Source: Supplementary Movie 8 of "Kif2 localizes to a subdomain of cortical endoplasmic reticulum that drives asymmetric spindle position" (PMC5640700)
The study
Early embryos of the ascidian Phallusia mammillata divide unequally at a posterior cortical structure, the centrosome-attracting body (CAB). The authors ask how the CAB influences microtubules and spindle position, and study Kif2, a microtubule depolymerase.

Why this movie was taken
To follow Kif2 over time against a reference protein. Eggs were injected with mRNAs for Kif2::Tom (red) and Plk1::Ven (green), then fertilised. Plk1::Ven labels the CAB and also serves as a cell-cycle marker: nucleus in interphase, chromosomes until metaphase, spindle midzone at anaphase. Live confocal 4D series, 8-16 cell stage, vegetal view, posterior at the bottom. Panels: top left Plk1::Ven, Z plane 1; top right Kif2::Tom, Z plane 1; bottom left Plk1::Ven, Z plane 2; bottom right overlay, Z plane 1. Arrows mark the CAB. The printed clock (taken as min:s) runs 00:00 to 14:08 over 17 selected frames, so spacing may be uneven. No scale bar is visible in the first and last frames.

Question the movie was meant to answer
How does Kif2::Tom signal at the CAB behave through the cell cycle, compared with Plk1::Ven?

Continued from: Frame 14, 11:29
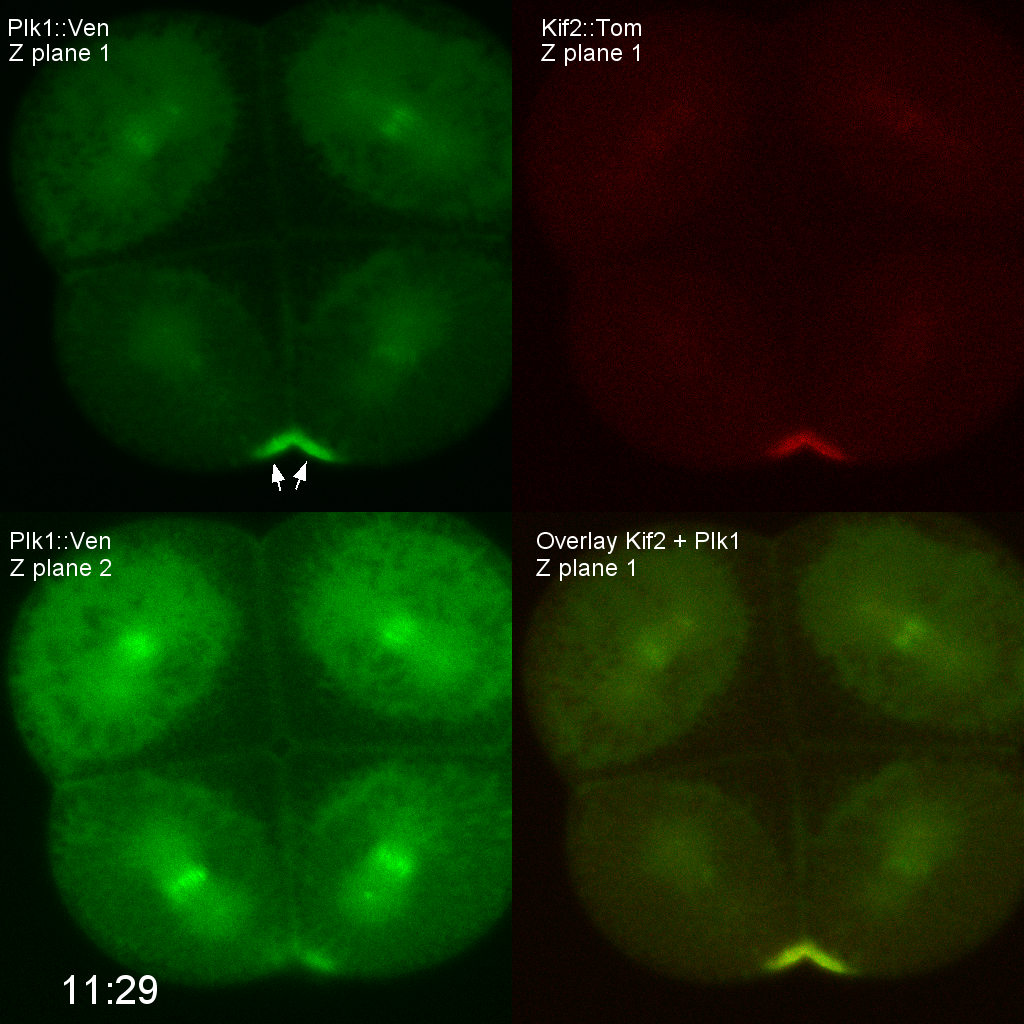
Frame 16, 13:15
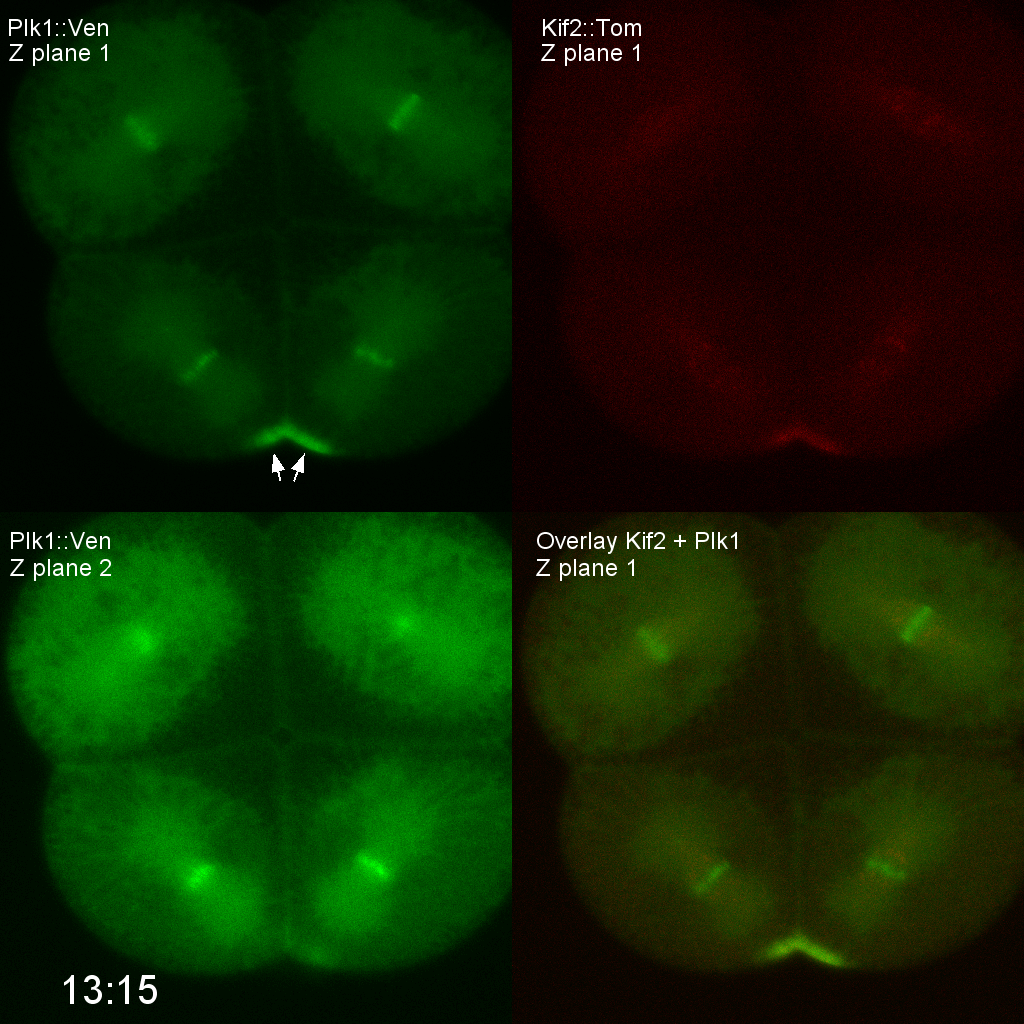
All four cells are now in anaphase, and Kif2 has largely left the CABs while most of the Plk1 stays. Plk1::Ven narrows into a sharp bar across each spindle, as expected for overlapping midzone microtubules between separating chromosomes, which are not labelled here. The bar seen earlier in one B4.1 cell was therefore probably an early midzone.

Kif2::Tom at the CAB dims steadily to a thin remnant, about a sixth of its level before nuclear envelope breakdown. Plk1 there also falls, by about a quarter over the interval, so part of the dimming may be shared focus, but Kif2 falls by more than half. Meanwhile Kif2 becomes brighter and grainier over the spindles, flanking the midzones, which argues against general bleaching. Whether this is the same Kif2 moving from the CAB or cytoplasmic protein binding anew cannot be told.

In both B4.1 cells the midzone continues toward the CAB and now lies about a fifth closer than the chromosomes did at 09:43. The CAB-facing half shows a compact Plk1 haze, while the anterior side fans out with radiating fibres, suggesting a smaller posterior aster. This should place the cut off-centre, though no furrow is visible. The approach runs while Kif2 is fading, so either the remaining Kif2 is enough, or microtubules shortened earlier, or another force, carry it.

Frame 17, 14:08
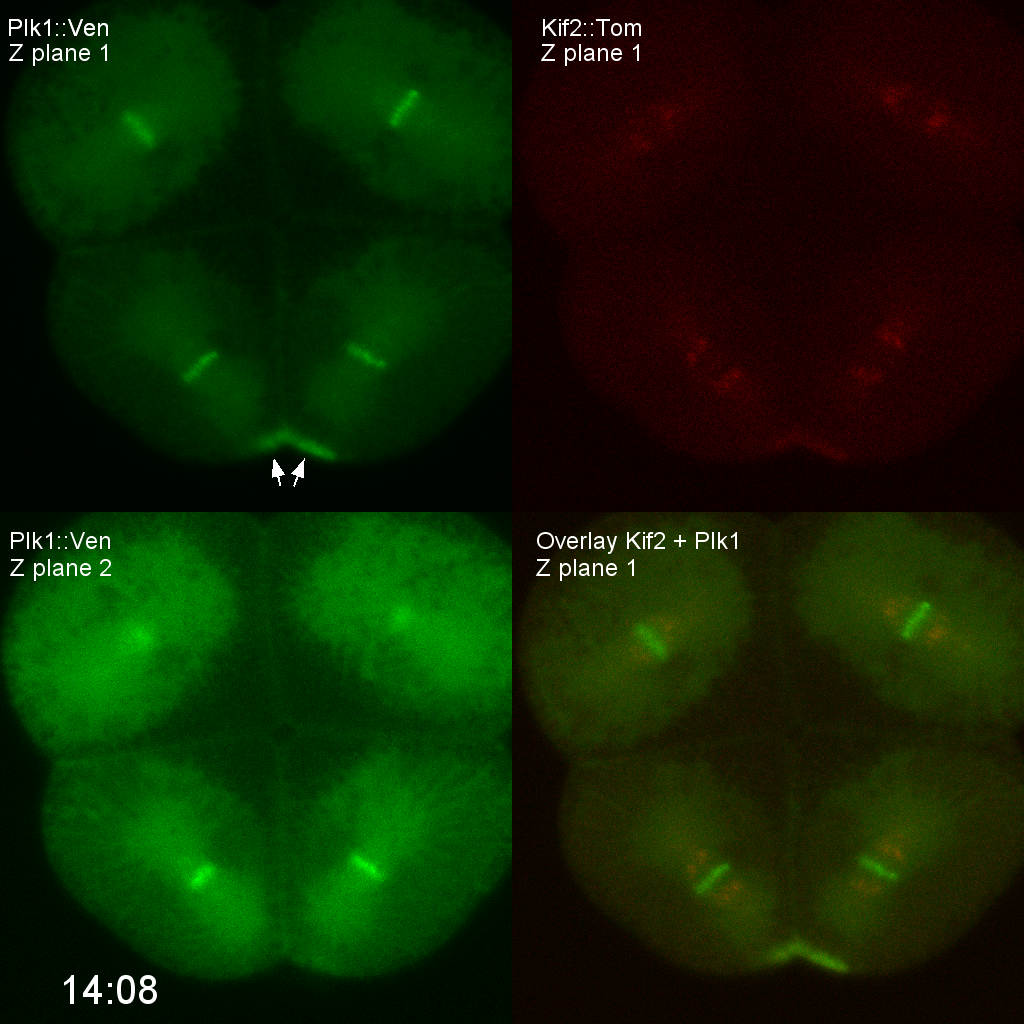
The embryo is now in late anaphase, and Kif2 gathers where the separated chromosomes should lie. In all four cells the diffuse Kif2::Tom over the spindle condenses into two granular clusters, one on each side of the Plk1::Ven midzone. They sit close to the midzone rather than out at the asters, so Kif2 is probably on or around the chromosomes, or on membrane assembling near them, rather than at the spindle poles. Neither is labelled, so this remains a guess. Since the A4.1 cells, which have no CAB, gain clusters too, Kif2 need not come from the CAB.

At the CAB, Kif2 is down to a trace. Plk1 now dims about as strongly as Kif2, each by roughly a third in brightness, so this last step is not selective for Kif2 and may partly be the CAB leaving the plane as the cells change shape.

In the B4.1 cells, the Kif2 clusters flank the midzone about equally. The spindle's core therefore looks symmetric, and the inequality lies in its off-centre position and unequal asters. The midzones come no closer to the CAB. The posterolateral flanks of both B4.1 cells flatten abruptly, leaving the CAB-bearing end narrower. This is probably the first sign of furrowing around the small posterior daughters, though no clear indentation has formed.

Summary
Each posterior B4.1 cell carries a CAB, which is known from earlier work to draw one spindle pole toward it and make division unequal. Kif2, a microtubule depolymerase, shares this cortex with Plk1 throughout interphase and prophase (00:00 to 07:57), where it could shorten arriving microtubules. Over that time the CABs change from a broad strip to a compact V about half as wide relative to the cells. Plk1 streaks and puncta lie between the B4.1 nuclei and the CAB and may mark microtubules and a centrosome, but similar streaks appear in CAB-free A4.1 cells, and the nuclei do not approach the CAB. The B4.1 nuclear envelopes break down by about 08:50, and the spindles form already aimed at the CAB. Kif2 starts to fall there at breakdown, has lost more than half by 11:29, around the start of anaphase, and is a trace at 14:08. Most Plk1 stays until 13:15 and then dims too. Plk1 meanwhile forms sharp midzones, and Kif2 gathers in two clusters around each one. The middle of each B4.1 spindle moves about a fifth closer to the CAB between 09:43 and 13:15. At 14:08 the B4.1 flanks flatten, probably the start of furrowing, but the unequal cut itself is not seen.

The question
Kif2::Tom occupies the CAB with Plk1::Ven in interphase and prophase (00:00, 03:32, 07:57) and begins to leave around nuclear envelope breakdown, well before anaphase. Relative to 07:57, about four fifths of the signal remains at 09:43, two fifths at 11:29, a sixth at 13:15 and less than a tenth at 14:08; the early values are upper limits, because the peak was saturated. Plk1 is level to 10:36 and still at nearly two thirds of its maximum at 13:15, but falls to about two fifths at 14:08, when the ratio no longer drops. Kif2's localisation at the CAB is therefore cell-cycle dependent, and Plk1 persists longer. Steady cytoplasmic Kif2 and its gain at the spindles argue against bleaching. The movie answers clearly for interphase to anaphase but only partly for the whole cycle: it ends before Kif2 could return, shows one embryo, and does not test whether Kif2 moves the spindle.

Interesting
First, Kif2 clusters flank the midzone in all four cells, including the CAB-free A4.1 cells (14:08). Kif2 may bind chromosomes or nearby membrane. The clusters are clear, their identity is not; co-imaging DNA and ER markers would tell, and photoconverting Kif2 at the CAB would test whether any comes from there.

Second, the CABs shorten and thicken before Kif2 leaves (00:00 to 07:57). Cortical contraction or ER clustering could concentrate Kif2 as mitosis nears. I am fairly confident of the shortening, but total Kif2 and Plk1 in the plane also rise severalfold, so recruitment or more of the CAB entering the focal plane must contribute. Full Z-stacks would measure it, and actomyosin inhibition would test the mechanism.

Third, the B4.1 spindles approach the CAB while Kif2 is fading (11:29 to 13:15), with a seemingly smaller posterior aster. Residual Kif2 may suffice, posterior microtubules may have been shortened earlier, or another force may pull. Cortical pulling on the spindle has been inferred at the CAB at the four-cell stage (PMC8691831). The approach is clear in both cells, its cause is not; tracking tubulin and centrosomes in 3D, with Kif2 inhibited at different stages, would separate these.

